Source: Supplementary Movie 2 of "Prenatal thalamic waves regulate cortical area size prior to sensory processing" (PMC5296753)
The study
The authors record spontaneous calcium activity in the embryonic mouse thalamus, before sensory experience, and test what it does in the development of sensory pathways and cortical areas.

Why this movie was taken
It is part of the basic description of spontaneous activity in untreated control tissue. It shows an acute brain slice (300-350 µm thick, for this pair of nuclei cut obliquely at about 45°) from an E16.5 control embryo, loaded with the calcium dye Cal520, whose fluorescence rises with calcium. The display is in pseudocolour and codes the change in dye signal; the colour scale is not given. There is one panel. A dashed outline marks the dLGN (visual thalamic nucleus); the VPM (somatosensory thalamic nucleus) is labelled beside it without an outline. Wide-field fluorescence, 30 frames, 250 ms apart, about 7 s in all. No clock or scale bar is visible, and the exact mouse line is not stated for this movie.

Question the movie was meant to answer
Where and when does the calcium signal change in the slice, and how is any activity distributed in space and time relative to the two labelled nuclei?

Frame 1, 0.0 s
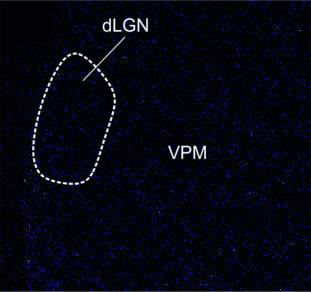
Two neighbouring sensory nuclei of the embryonic thalamus share this slice: the dLGN, whose neurons will relay retinal input to visual cortex, and the VPM, whose neurons will relay whisker input to somatosensory cortex. At E16.5 the neurons are postmitotic. In rodents their axons enter the subplate below the cortex at about E15 and wait there for some days (PMC7619050), so thalamic activity could already influence cortical targets. The eyes and whiskers do not yet supply mature sensory drive, and slicing has cut off most of what input exists. Any activity here therefore probably has to arise within the thalamic tissue. In other immature circuits, depolarization opens voltage-gated calcium channels, and gap junctions, immature synapses or released transmitter recruit neighbouring cells, so that whole groups fire together. Cal520 reports the resulting rise in cytosolic calcium, here pooled over many cells and depths. The experiment asks whether such events occur, and whether they stay within one nucleus or involve both.

At this moment the network is quiet. Neither the outlined dLGN nor the VPM shows a coherent calcium rise, and the faint scattered specks, which do not respect the nuclear border, are most likely noise. Because the display codes change in signal, the dark tissue means neurons near their resting calcium level, not absent or dead cells.

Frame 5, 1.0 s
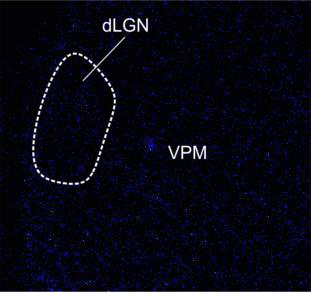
A small patch of tissue on the VPM side, between the dLGN border and the VPM label, has just begun to raise its calcium. The signal is absent through 0.7 s and appears at 1.0 s as a compact, coherent spot about an eighth of a dLGN width across, clearly stronger than any noise speck of similar size so far. A rise within one 250 ms interval fits depolarization opening voltage-gated calcium channels. The spot is probably wider than one embryonic cell body, which favours a tight cluster of neurons, but wide-field blur leaves a single neuron possible. Slower release from internal stores, in a neuron or glial cell, is also possible.

With only one frame of evidence, this could still be an isolated event. If it is a network initiation site, neighbouring cells should be recruited next. So far they have not been: the surrounding VPM stays near baseline, and so does the dLGN, where a faint speck at 0.7 s was gone a frame later.

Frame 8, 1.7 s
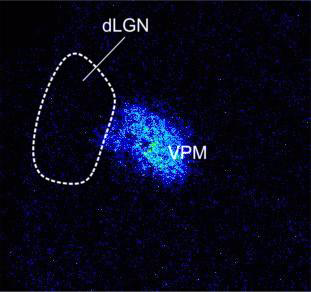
The spot seen at 1.0 s was a real initiation site: VPM cells around it are now recruited into a spreading calcium wave. The active area grows with every frame from 1.2 to 1.7 s, always continuous with the origin, so neighbours are probably exciting neighbours rather than answering one shared input. Spread is uneven, forming an elongated domain that runs roughly diagonally through the VPM, perhaps following local coupling or excitability. Cells near the origin stay active and their calcium keeps climbing while the front advances, which fits prolonged depolarization with continuing calcium entry.

In about 0.7 s the front has covered roughly half a dLGN width. Astrocyte calcium waves in culture travel at only about 9-23 µm per second (PMC5640625), less than 20 µm in this time, whereas half a dLGN is probably well over that. This favours electrical spread. Thalamic waves at these ages are attributed to gap junctions (PMC7619050), but nothing in this movie separates them from synapses.

By 1.7 s an arm of weak signal reaches the dLGN edge and slightly crosses it. This could be early recruitment of dLGN neurons or scattered light from the VPM; most of the dLGN is still at baseline.

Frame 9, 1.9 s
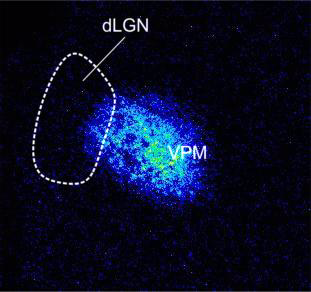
The calcium wave now involves both nuclei: dLGN cells next to the VPM have very probably joined it. The weak arm of 1.7 s has strengthened and occupies about the nearest quarter to third of the dLGN at mid-height. Within one 250 ms interval, signal just inside the outline rises several-fold, while the neighbouring VPM tissue rises only by about a quarter. Light scattered from the VPM should rise in proportion to its source, so scatter alone is now a poor explanation. The excitatory coupling therefore seems to continue across the border, at least where the outline places it; the far dLGN is still at baseline.

The VPM front also advances away from the dLGN, while calcium in the VPM core climbs further, so early-recruited cells are still gaining calcium faster than they clear it. The darker gaps inside the active area may hold cells that are less excitable, recruited later or poorly loaded with dye, or fibre bundles.

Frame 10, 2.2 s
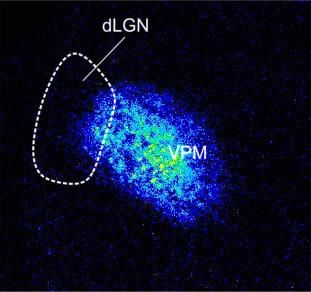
The wave is still recruiting cells in both nuclei, but faster in some directions than others. Within 250 ms, the VPM front moves clearly outward along the VPM's long axis, away from the dLGN, while the front inside the dLGN gains only about a quarter to a half as much and the far dLGN stays at baseline. Both long flanks of the VPM, the one just below the dLGN and the one opposite, advance much less. Cells beyond them may be weakly coupled or less excitable, or the nucleus may end there. The second is plausible: in a companion recording of another slice, the authors draw the VPM margin along the flank below the dLGN. In general, higher-order thalamic nuclei join such waves only by about E18 (PMC7619050), which could limit spread at the opposite flank.

Behind the front, calcium keeps climbing in the VPM core and in the dLGN cells already recruited, where small patches inside the outline now match much of the neighbouring VPM. This local rise strengthens the case for real dLGN activity over scattered light. No region has begun to recover, so calcium entry probably still exceeds clearance.

The main dark gaps between core and border persist in place, making late recruitment less likely than poor dye loading, low excitability or fibre bundles.

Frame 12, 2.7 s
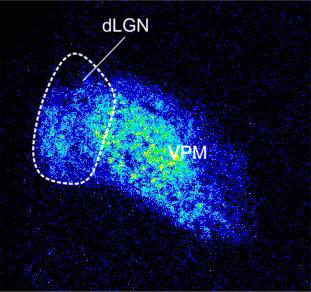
The wave now recruits most of the dLGN, and it does so in a burst rather than by the slow advance seen up to 2.2 s. At 2.4 s calcium still falls off from the VPM border to the middle of the nucleus. By 2.7 s the front has crossed the remaining half to the far edge in one 250 ms step, leaving mainly the tip farthest from the VPM core at baseline. Far dLGN cells form a patch brighter than the strip between them and the border, which scattered VPM light cannot explain, so dLGN cells are active themselves. The strip was already rising at 2.4 s, ahead of the far cells, so the order still runs from border to far edge and needs no connection that skips the strip. The strip probably responds weakly or loads less dye: in a companion control recording, very probably of this same slice, a wave that starts at the far edge leaves the same strip dim.

The signal largely stops at the far dLGN outline. The dLGN lies near the lateral surface of the thalamus, and the dark margin beside the tissue begins only about a fifth of a dLGN width beyond the outline, so the wave has probably run out of thalamic neurons to recruit. In the VPM, the front still moves away from the dLGN, mostly as a tapering extension, while core calcium changes little. Entry and clearance there may be approaching balance.

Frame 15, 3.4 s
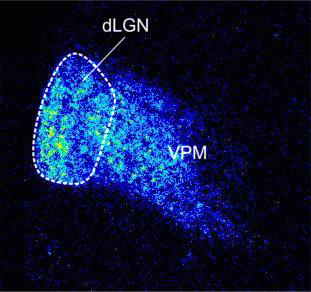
The wave has passed its peak in the VPM while the dLGN is still completing its response, so the strongest activity has moved from the somatosensory nucleus to the visual one. VPM core calcium falls from 2.9 s onward. Calcium entry there has probably dropped below clearance by pumps, exchangers and store uptake, perhaps as calcium channels inactivate or potassium currents repolarize the cells.

Meanwhile, dLGN calcium climbs until about 3.1 s, most strongly along the far edge, and the tip is recruited last, by 3.4 s. This rise while the VPM dims confirms that dLGN cells generate their own signal.

Recovery does not simply follow recruitment order: VPM tissue near the border, closer to the origin, stays elevated longer than the distant VPM. The faint outer VPM fringe fades along with the core, so it may have been weakly active cells or partly scattered light. The strip inside the dLGN brightens but stays dimmer than the far edge, favouring a weaker response or less dye over simple delay.

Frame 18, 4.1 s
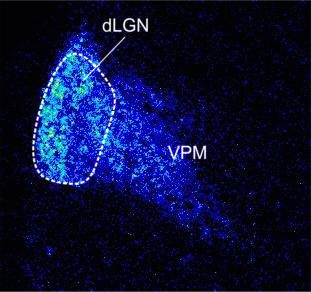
The wave is recovering across most of both nuclei, yet it still recruits cells at one end. Calcium falls steadily through the VPM, and now also in the border side and lower middle of the dLGN, so clearance exceeds entry there. The fall is slower than the rise: residual signal outlines most of the active area more than a second after the VPM peak. Slow extrusion, continued weak firing or calcium buffering by the dye could each contribute.

Meanwhile, cells at the dLGN tip keep gaining calcium, and a tapering extension grows beyond the outline from 3.6 s. The tip was therefore only beginning its response at 3.4 s, and the dLGN outline is not a barrier at this end. The extension grows while the rest dims, so it probably contains active cells, in an adjoining nucleus or in dLGN missed by the outline, though some scattered light from the tip may add to it. The far edge also declines, but remains the most active strip.

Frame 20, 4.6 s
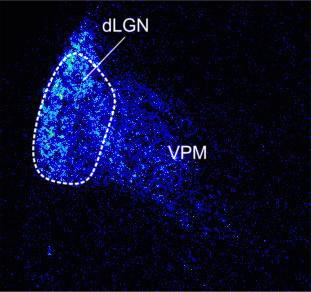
The wave's last active front now lies outside the outlined dLGN, while the tissue recruited earlier moves closer to rest. In the extension beyond the dLGN tip, calcium rises through 4.3 and 4.6 s until it nearly matches the tip, and the front creeps farther outward. The tip itself no longer brightens, so light scattered from it cannot explain this gain; the extension very probably contains its own active cells, though their nucleus cannot be identified here. The front advances more slowly than the early VPM wave, perhaps because coupling or excitability is weaker there.

Elsewhere, clearance dominates. VPM calcium falls to a weak, fairly even residue and its distant extension breaks into faint patches. Inside the dLGN, the far edge dims, more at the end away from the tip, so recovery here roughly follows recruitment. No VPM cells visibly reactivate, which would fit a refractory period after the wave, but simple lack of renewed excitation would look the same.

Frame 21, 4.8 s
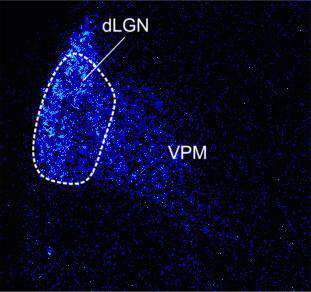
The wave has probably stopped recruiting new cells, and clearance now dominates almost everywhere it passed. Between 4.6 and 4.8 s the outer part of the extension beyond the dLGN tip holds its calcium signal but gains no clear ground, as if entry and clearance there are near balance, while the part next to the tip already dims by roughly a tenth. One frame cannot tell a true stop from a pause. The front may have run out of excitable or well-coupled cells.

Inside the dLGN, calcium falls along the whole far edge by about a fifth, to a similar degree at both ends, and the brighter patches shrink. The tip also keeps declining, but proportionally less. Recovery therefore still follows the late recruitment sequence: furthest along in the far edge, less so in the tip, and only beginning in the extension. Because the outer extension keeps its signal while its neighbours dim, this is not simply a drop in overall image brightness.

VPM calcium thins further toward baseline, by roughly a quarter to a third, with no new initiation site, so the nucleus that started the wave is still not restarting it.

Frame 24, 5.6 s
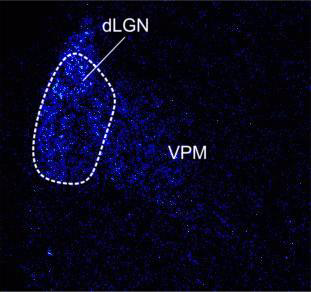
The wave has ended: no new tissue is recruited, and calcium is now being cleared everywhere, including the extension beyond the dLGN tip. The extension dims from 5.1 s without gaining ground, so the halt at 4.8 s was a true stop rather than a pause. Its cells were among the last recruited and among the last to start recovering, which fits a response that each region runs through after its own activation.

The tip keeps the most calcium, followed by the adjoining extension and far edge, though all are fading. The centre and lower middle of the dLGN approach baseline, while cells near the VPM border keep a weak residue although they joined earlier. Recovery therefore depends on more than recruitment order. A smaller response in the centre is not the whole explanation, because its displayed signal has fallen to about a fifth of its own peak, against nearly a third at the border. The centre may clear calcium faster or stop firing sooner, although a nonlinear display could exaggerate the difference.

VPM calcium thins to a faint residue over its former active area. Neither nucleus shows a new initiation site, but this short quiet period cannot separate refractoriness from absence of a trigger.

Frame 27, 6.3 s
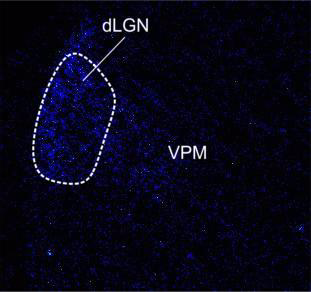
The tissue is still returning to rest, with no sign of renewed recruitment. Calcium keeps falling in both nuclei: the brighter patches at the dLGN tip and far edge merge into a weak, grainy residue, and the extension beyond the tip dims and breaks up. The VPM is almost at baseline, with only faint residue near the dLGN and in its former core. The border-side dLGN cells have dimmed since 5.6 s but still hold about twice the signal of the centre and nearly as much as the far edge, so their slower recovery persists.

The tip remains the highest area, followed by the far edge, about 3 s after the far edge peaked. Such a long tail probably reflects slow extrusion and dye buffering more than continued firing, but Cal520 cannot separate these.

A small spot well outside the dLGN stays elevated in place without recruiting neighbours, so it is not seeding a wave. It could be one cell with sustained calcium or a dye artefact.

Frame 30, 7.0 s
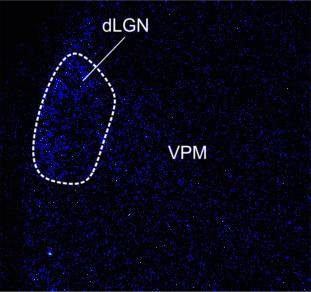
Both nuclei have almost returned to rest, about 6 s after the wave began in the VPM. Calcium falls only slightly over this interval. The dLGN tip and far edge keep a weak, grainy residue, strongest at the tip, the extension beyond the tip has nearly faded out, and the VPM is close to baseline. A slight brightening across the dLGN at 6.5 s is gone by 6.8 s and does not spread, so it is not a new event. This slow final decline still fits clearance of residual calcium, with dye buffering probably lengthening it.

The movie therefore shows one event shared by both nuclei: VPM cells start it, dLGN cells join and peak later, and tissue beyond the dLGN tip is recruited last. With most external input cut, this suggests that embryonic thalamic tissue can generate and pass activity between future sensory modalities. One wave cannot show whether the VPM usually leads, how often waves recur, or which coupling carries them. A companion control recording, very probably of this same slice, shows a wave starting in the dLGN and entering the VPM, so the VPM does not always lead.

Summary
Embryonic thalamic cells can generate and pass on activity with most external input cut away. At 0.0 s both nuclei are quiet. At about 1.0 s a small group of VPM cells raises its calcium, and by 1.7 s it has recruited its neighbours into a wave. In other immature circuits, depolarization opens calcium channels, and gap junctions, synapses or released transmitter excite nearby cells. Prenatal thalamic waves are attributed to gap junctions (PMC7619050); the spread here fits such coupling but does not test it.

By 1.9 s dLGN cells beside the VPM have very probably joined, and by 2.7 s most of the dLGN is active. VPM core calcium falls from 2.9 s while the dLGN reaches a plateau at about 3.1-3.6 s, so by 3.4 s the strongest activity lies along the dLGN's far edge. Tissue beyond the dLGN tip is recruited from 3.6 s, and its front halts by 4.8 s. Clearance then dominates, and by 7.0 s both nuclei are near rest, with a weak residue in the dLGN, strongest at its tip.

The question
The movie answers this clearly for one event, but only partly for spontaneous activity in general. Calcium rises first in the VPM (1.0 s), spreads through it and across the dLGN border (1.7-1.9 s), fills most of the dLGN (2.7 s), and continues beyond its tip (3.6-4.6 s). The 3.4 s frame is the best evidence that the dLGN cells are themselves active, because their far edge outshines the fading VPM. Activity is therefore a propagating wave shared by both nuclei, neither synchronous nor confined to one. A single wave gives no frequency, usual origin or preferred direction. A companion control recording, very probably of this same slice, shows a wave starting in the dLGN and entering the VPM, so propagation can run both ways. The VPM has no outline, so its limits are uncertain, and wide-field signal cannot resolve single cells.

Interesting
First, the front crosses the far half of the dLGN in one 250 ms step (2.4-2.7 s), and far-edge cells respond more strongly than the strip nearer the VPM. The strip starts first, so no pathway has to skip it. It is also dim in the companion wave that starts at the far edge, so its weakness belongs to the tissue rather than to this wave's route; low excitability, fibres or poor dye loading could each explain it. Faster two-photon imaging with resting-dye images would help separate them.

Second, tissue beyond the dLGN tip is recruited late and slowly, and it follows the tip in the companion wave too. It very probably contains active cells. Higher-order nuclei are reported to join thalamic waves only by about E18 (PMC7619050), so dLGN missed by the outline is a good guess, though another nucleus is possible. Nuclear markers applied to the same slice after imaging would identify it.

Third, the wave crosses the VPM border but stops at the dLGN's far edge and along the long flanks of the VPM, and the companion wave fills much the same territory. At the far edge thalamic tissue probably runs out, because the dark margin beside the tissue lies close by. At the flanks the VPM may simply end, or its neighbours may not yet be coupled. I am confident of the stops and unsure of their causes. Tissue markers and dye-coupling across each boundary, with gap-junction, glutamate-receptor and sodium-channel blockers, would test this.

